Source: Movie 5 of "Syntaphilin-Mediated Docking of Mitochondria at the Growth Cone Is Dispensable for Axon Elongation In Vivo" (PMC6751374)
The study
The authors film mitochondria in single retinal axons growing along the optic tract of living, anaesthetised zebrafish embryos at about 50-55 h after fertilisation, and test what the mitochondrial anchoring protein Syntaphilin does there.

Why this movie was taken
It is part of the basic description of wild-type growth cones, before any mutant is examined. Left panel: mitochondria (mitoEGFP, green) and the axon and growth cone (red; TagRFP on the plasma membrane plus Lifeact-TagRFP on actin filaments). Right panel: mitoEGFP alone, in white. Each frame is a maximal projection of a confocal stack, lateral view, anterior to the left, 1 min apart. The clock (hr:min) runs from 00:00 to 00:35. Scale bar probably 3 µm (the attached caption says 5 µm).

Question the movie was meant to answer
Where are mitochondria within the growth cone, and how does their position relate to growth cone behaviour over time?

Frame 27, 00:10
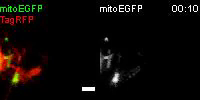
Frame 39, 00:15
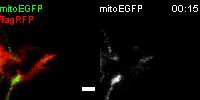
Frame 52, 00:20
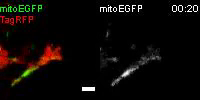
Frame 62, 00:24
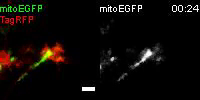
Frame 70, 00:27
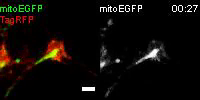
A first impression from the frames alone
A small mitochondrion probably travels with the protrusion while the bulk stays behind. Seen (per-minute notes): a compact mitoEGFP spot in the young process at 00:14-00:18, at 00:16 about four times brighter than places with stronger TagRFP, so bleed-through does not explain it. Patchy distal mitoEGFP remains to 00:20. Inference: mitochondria may divide into a small fraction that enters new protrusions early and a large docked or size-limited fraction. It could supply ATP or calcium buffering at the front.

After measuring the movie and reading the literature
A few mitochondria run ahead of the rest
As this one nerve-fibre tip stretches forward in a living fish, most of its mitochondria lag behind while a small speck already lies well forward, as the authors show for this same recording in their Figure 3.

What could not be shown comes first. There is no TagRFP-only axon and no unprojected stack, so neither bleed-through nor an axon at another depth can be fully excluded. One image per minute cannot show whether one mitochondrion is followed or whether it split from the main cluster. Fission, size limits and a supply of ATP or calcium buffering are untested.

What is seen concerns one forward process in one growth cone. It forms between 00:13 and 00:20, a span of eight independent images. The main mass of mitochondria stays near the base until 00:19. A compact mitoEGFP spot lies well ahead. At 00:16 it has a level of 73, while 45 places with equal or stronger TagRFP average 13 and never exceed 21. The same comparison is clear in three of eight images (00:14, 00:16 and, on only six control pixels, 00:18), weak in two, not possible in two, and no longer isolates the spot in one. An image before the process formed, 00:11, gives a ratio of 1.6, and the regression residuals at 00:12-00:13 are nearly as high as at 00:18. The firm evidence is therefore at 00:14 and 00:16, and the patchy signal at 00:20 may be partly haze.

"Travels with the protrusion" is not supported. After 00:15 the spot stays at 37-41 pixels while the tip goes from 51 to 60; the bulk reaches that stretch by 00:21-00:23.

Similar forward spots appear by eye in four of five other movies, including one of two mutant movies. In the three where the automatic test is usable it passed in 5 of 18, 12 of 25 and 34 of 67 images. One of these is the pausing growth cone of Figure 2A and another is pausing for its first 47 minutes, so forward spots are not special to advance.

The source paper already reports the finding. Figure 3A shows this recording with blue arrows on distal clusters at 00:13, 00:16, 00:19 and 00:22, and Figure 3C plots their intensity. The text calls them pioneering mitochondrial clusters and quantifies them, and Figure 8 makes the syntaphilin comparison: smaller area, same number. Papers on fission and size control of axonal mitochondria concern other steps.

The observation is real in part, already published from this same movie, and of low further interest.

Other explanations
(1) TagRFP bleed-through or diffuse EGFP: about 7% for the spot at 00:14 and 00:16, but it cannot be excluded for the distal signal at 00:13, 00:15, 00:17 or 00:20, and is likely for the haze (green-red r = 0.2-0.7). The decisive test, a TagRFP-only axon, is not in the data.
(2) A mitochondrion in another axon at a different depth: about 10%. For: a faint neighbouring axon carries its own spot. Against: the place was dark until the process arrived and the spot lies within its outline. Unprojected stacks are not available.
(3) Several organelles in turn, not one: about 40%, as a refinement of the best explanation; cannot be tested at 1-min sampling.

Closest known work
PMC6751374 (source, opened): same recording, same object, same reading, quantified; it does not claim fission or size sorting. Nothing of the confirmed observation is left as new; only the stalling of the spot is not stated in the passages read. PMC6258764 (opened in part): MFF limits the size of mitochondria entering cortical axons from the soma; related idea, different step. PMC6887118 (opened in part): NGF-induced mitochondrial fission is needed for branching but not for growth-cone size or filopodia number; different setting.

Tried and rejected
Bleed-through: rejected for 00:14 and 00:16, weakly for 00:18, not for the other images or the haze. My earlier claim of 4-9 SD in all five images is withdrawn, since 00:12-00:13 give 3.3-3.7. The first automatic run on the main movie (9 passes of 22) is not used, because several passes are the neighbouring axon's spot at (12-15,57); a check restricts the window. Co-travel: rejected after 00:15. Drift: 0.5 px or less. Specificity to advance: not supported, since spots also appear in pausing growth cones. Literature searches gave nothing closer than the source paper.

